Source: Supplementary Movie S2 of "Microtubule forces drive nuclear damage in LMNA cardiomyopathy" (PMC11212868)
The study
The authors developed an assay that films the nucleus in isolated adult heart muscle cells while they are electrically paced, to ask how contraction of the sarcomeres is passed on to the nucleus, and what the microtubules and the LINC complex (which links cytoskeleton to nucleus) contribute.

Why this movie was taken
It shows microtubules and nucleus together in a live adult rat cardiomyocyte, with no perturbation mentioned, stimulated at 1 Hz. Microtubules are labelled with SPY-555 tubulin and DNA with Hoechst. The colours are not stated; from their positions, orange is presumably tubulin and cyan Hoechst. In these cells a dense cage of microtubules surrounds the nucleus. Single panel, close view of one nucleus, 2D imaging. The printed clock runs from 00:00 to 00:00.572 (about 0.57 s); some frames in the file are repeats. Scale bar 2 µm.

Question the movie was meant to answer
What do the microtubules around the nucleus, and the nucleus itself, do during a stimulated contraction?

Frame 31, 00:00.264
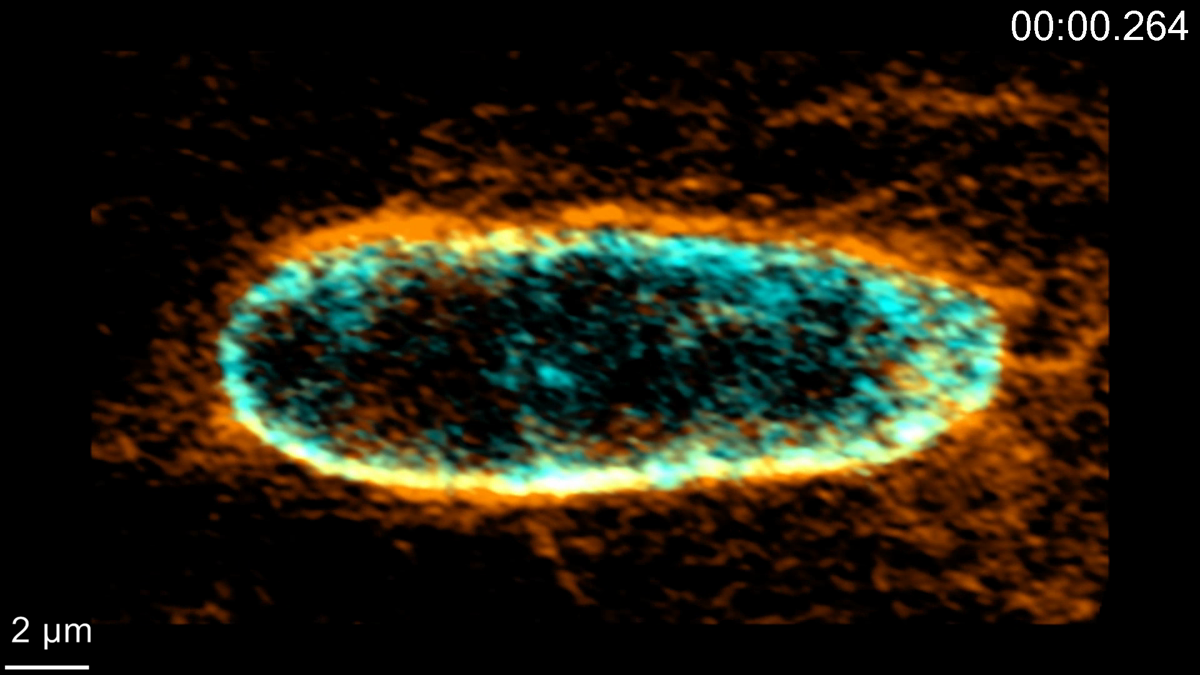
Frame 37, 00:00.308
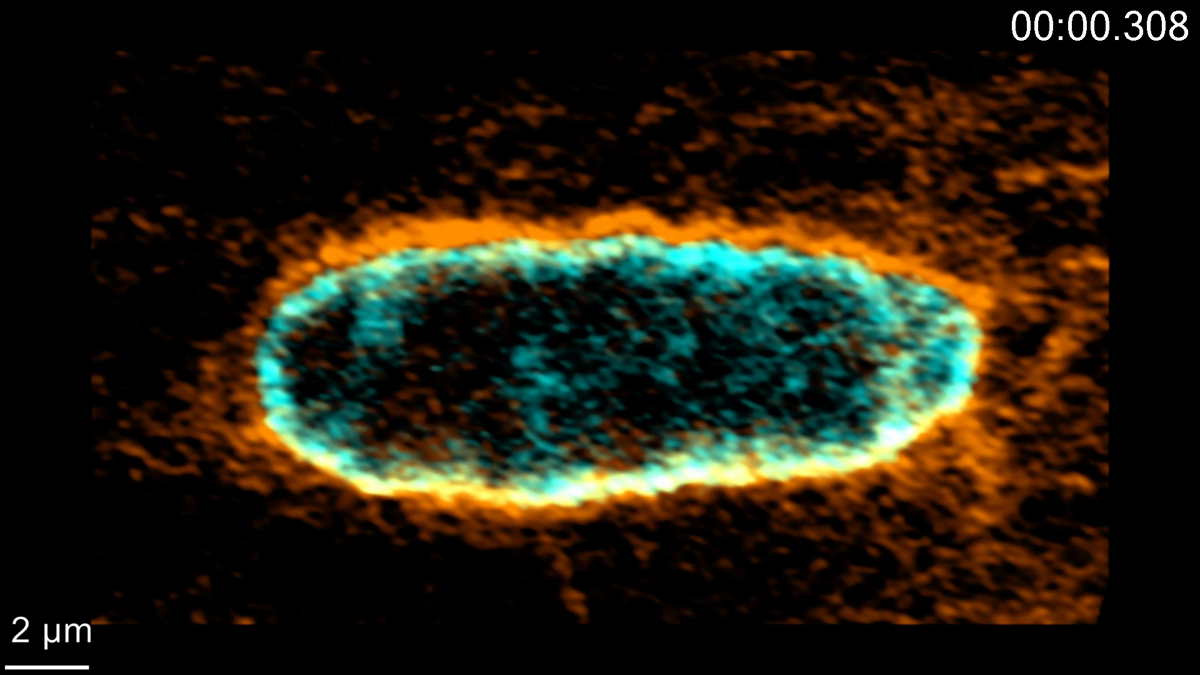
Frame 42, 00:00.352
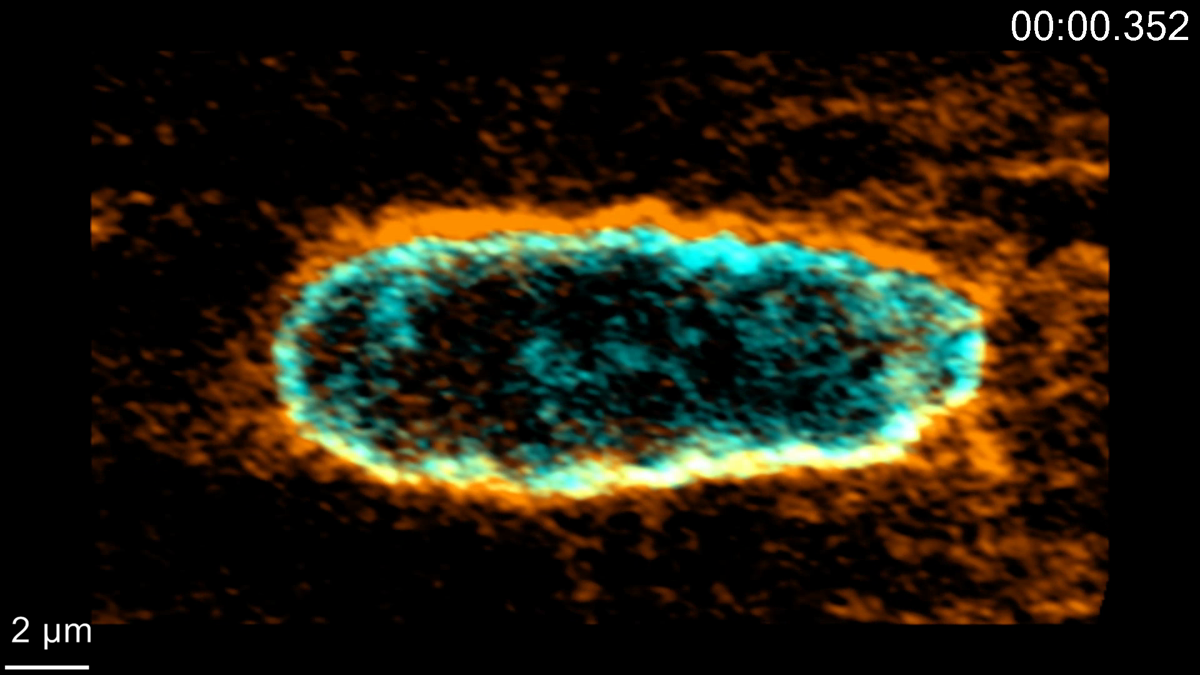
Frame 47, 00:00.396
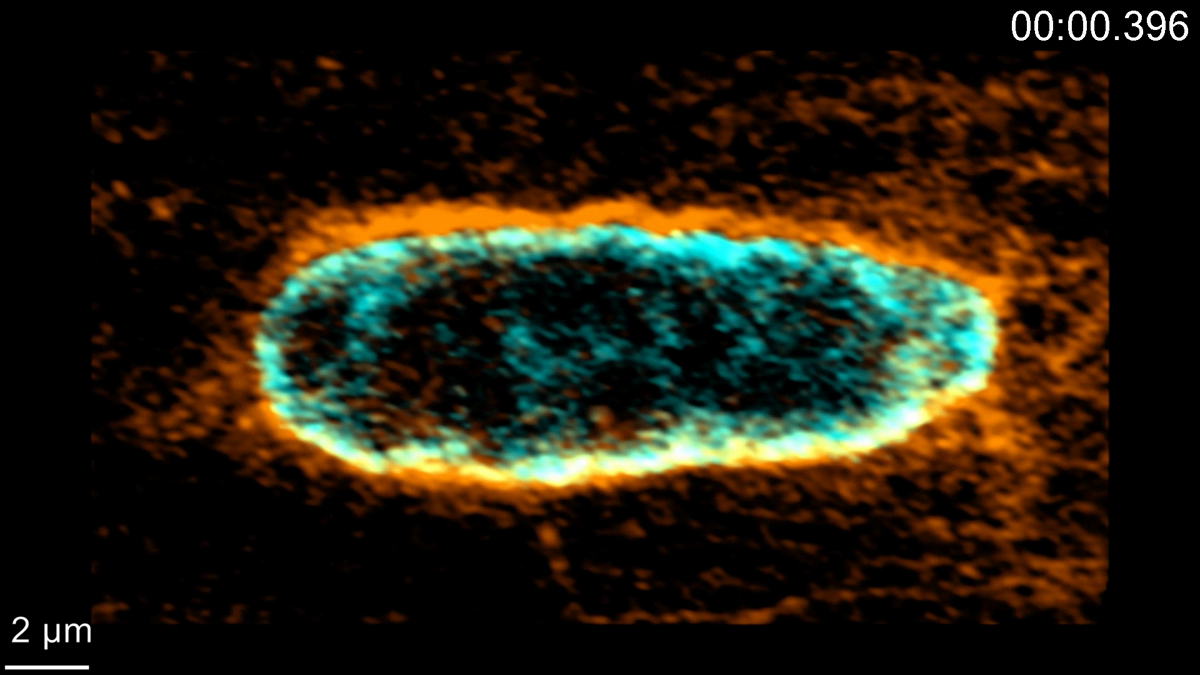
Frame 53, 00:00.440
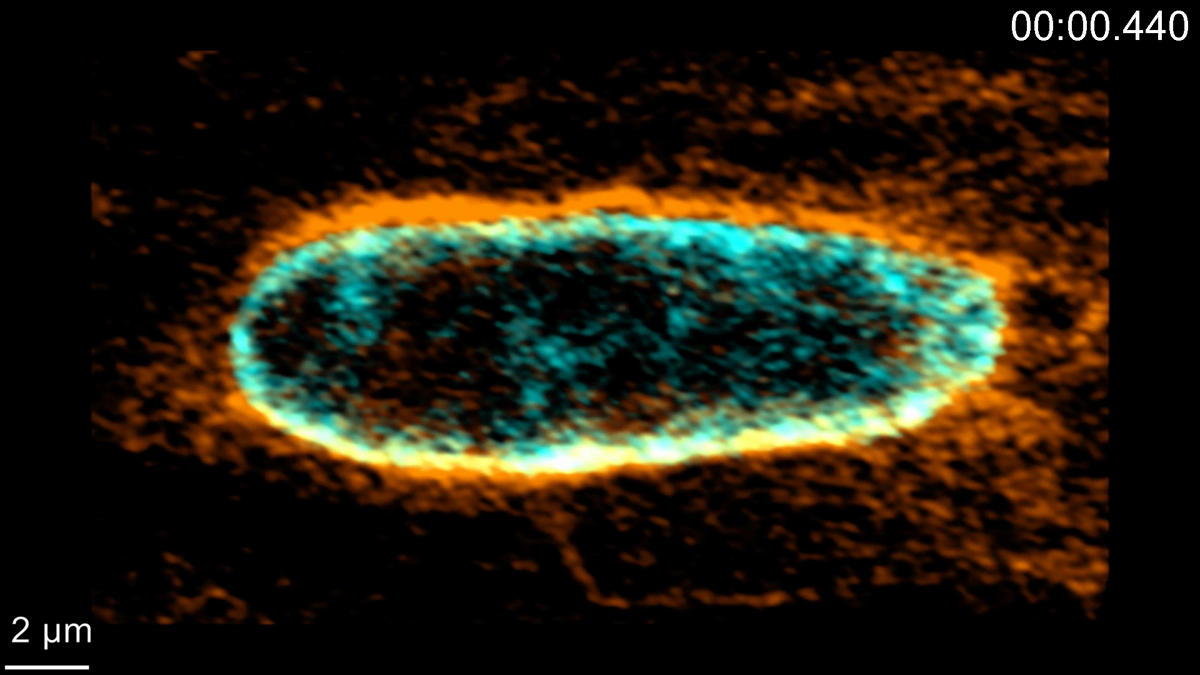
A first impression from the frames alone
Nuclear envelope and microtubule cage ripple together during compression, with sarcomere-like spacing. Seen: flanks smooth at rest become finely wavy at 308, 352 and 396 ms and are smooth again by 440 ms. The waves keep their sites on the nucleus while it slides, and Hoechst and tubulin share the contour on one flank, with crests roughly 1.6-1.8 µm apart. Ripples that appear with shortening and vanish before length is fully regained suggest a threshold. Inference: sarcomeres could be imprinting on the envelope through Z-discs or LINC sites, the lamina could be wrinkling as slack appears, or buckling cage microtubules could be dragging the envelope. Established: microtubules in contracting cardiomyocytes can buckle at a similar wavelength, so spacing alone does not choose between these.

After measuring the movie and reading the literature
Heart nucleus edge grows slightly wavier when squeezed
In one beat of one rat heart cell, one side of the nucleus (edge seen by its DNA stain) became slightly wavier in the three images where it was shortened, by well under 0.1 micrometre on average, while the other side kept similar bumps throughout; that sarcomeres or microtubules cause it was not tested.

The deciding tests cannot be run here: there is no envelope label, no microtubule or LINC perturbation movie, no sarcomere label in this cell and no second beat. Cause therefore stays open.

The first reader saw a heart nucleus's flanks ripple as the cell shortened, and suspected printed sarcomeres. The movie holds 14 distinct images of one beat, three of them contracted. On the lower flank the edge of the DNA signal is wavier in 3 of 3 contracted frames, 48-66 nm rms, than in 11 of 11 others, 24-38 nm. On the upper flank there is no gain. Its bumps recur in the three frames more consistently than in nearly all of 165 resting triples, though consecutive frames have an advantage in that test. They already exist at 264 ms, and once the resting pattern is removed only two of the three frames agree. The ripples move with chromatin in three of four blocks and the fourth lags at one step, which argues against a scan-line artefact.

The flanks are not smooth at rest: contracted and resting patterns correlate 0.73 and 0.46. Spacing runs from 1.5 to 2.9 µm and is not sarcomere-like overall. Tubulin waviness does not rise. Its ridge follows the DNA edge best in contraction, but its outer edge does not follow on the lower flank.

Movie S1 does not firmly repeat the increase. Its scallops exist at rest and recur; the lower flank is 49 against 43 nm, the upper unchanged, and beat-matched values overlap. Its actin label gives one hint of register with sarcomeres, r 0.48, p 0.007, on one flank, in two of four beats, with mismatched wavelengths.

The best guess, about even odds, is that a surface with shallow corrugations gains slack when the nucleus shortens by 5-9%, so some corrugations deepen. Cage buckling pulling on it, or a shift of focal plane (the upper rim brightens and sharpens somewhat), remain live rivals.

The authors already report cage buckling from this cell and mark it in Fig. 2G, where the wavy DNA edge is visible and unremarked. PMC12653334 says nuclear membrane changes with sarcomere length were shown in earlier work, citing Bloom & Cancilla 1969 and Bloom 1970, which I could not open. What is left is a small live measurement in one cell, of a known kind.

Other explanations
1. Microtubule cage buckling drags the nuclear surface (about 20%). For: authors report cage buckling in this cell (Fig. 2G); tubulin ridge and Hoechst edge co-vary. Against: tubulin waviness does not rise and its outer edge does not follow on the lower flank. Perturbation needed, not available.

2. Change of optical plane (about 15%, and may contribute to the first). For: the right pole cap looks different from 308 ms; upper Hoechst peak brightness rises from 128-143 to 182-195 and upper edge sharpness from 0.097-0.113 to 0.111-0.121. Sharper, brighter rims alone could make upper bumps more repeatable. Against: lower-flank sharpness does not rise (0.112-0.120 against 0.109-0.134 elsewhere), yet that is the flank that gains amplitude.

3. Sarcomere or Z-disc imprint (about 7%). For: in S1 systole the upper contour correlates with adjacent actin, r 0.48, surrogate p 0.007 (1 of 4 tests; about 0.03 corrected). Against: by beat 0.17, 0.00, 0.65, 0.75 (2 of 4); lower flank r 0.27, p 0.17; rest 0.13 and 0.05; contour spacing 1.97 and 2.81 µm against actin 1.60 and 1.54 µm. Cannot be tested in S2.

4. Scan or processing artefact (about 8%). For: fast-mode Airyscan is described for the Hoechst assay; S2 settings are not given. Against: a line-locked stair should shift oppositely on oppositely sloping flanks, but both flanks move with chromatin; no extra row-frequency power; no antiphase column jitter when contracted. Aliasing of a periodic stair is not excluded.

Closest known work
Nearest opened: PMC11212868 (source) and PMC12611788 (published version). Same: this very movie, with cage buckling reported in systole. Left as new: only the measurement that the Hoechst edge is wavier on one flank in 3 frames, moves with chromatin and partly keeps its resting pattern.

PMC12653334 (opened): live cardiomyocyte nuclei shorten and widen in contracture; it says a relationship between sarcomere length and myocardial nuclear membrane changes was already shown, citing Bloom & Cancilla 1969 and Bloom 1970. Those originals were not opened; that they describe folded envelopes at short sarcomere length is recalled, a lead only. If right, the idea is about 55 years old and only the live timing differs.

PMC10487505 (opened by keyword): review, nothing on ripples in passages returned. PMC5441927 (Robison 2016, microtubule buckling): tried, not available. PMC13650492: abstract only, wrinkles in epithelial nuclei, not beat-driven.

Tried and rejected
Fixed-threshold contour gave gaps and spikes. First minimum-cost trace searched too narrow a range on the upper flank; those numbers are discarded and redone. Staircase artefact disfavoured. One sarcomere-like wavelength not supported. Z-disc phase in S1: one of four tests positive, inconsistent between beats. Caveat on the 165-triple comparison: resting triples are drawn from the whole record, whereas the three contracted frames are consecutive, which favours the contracted set. The shift allowance applied to both.

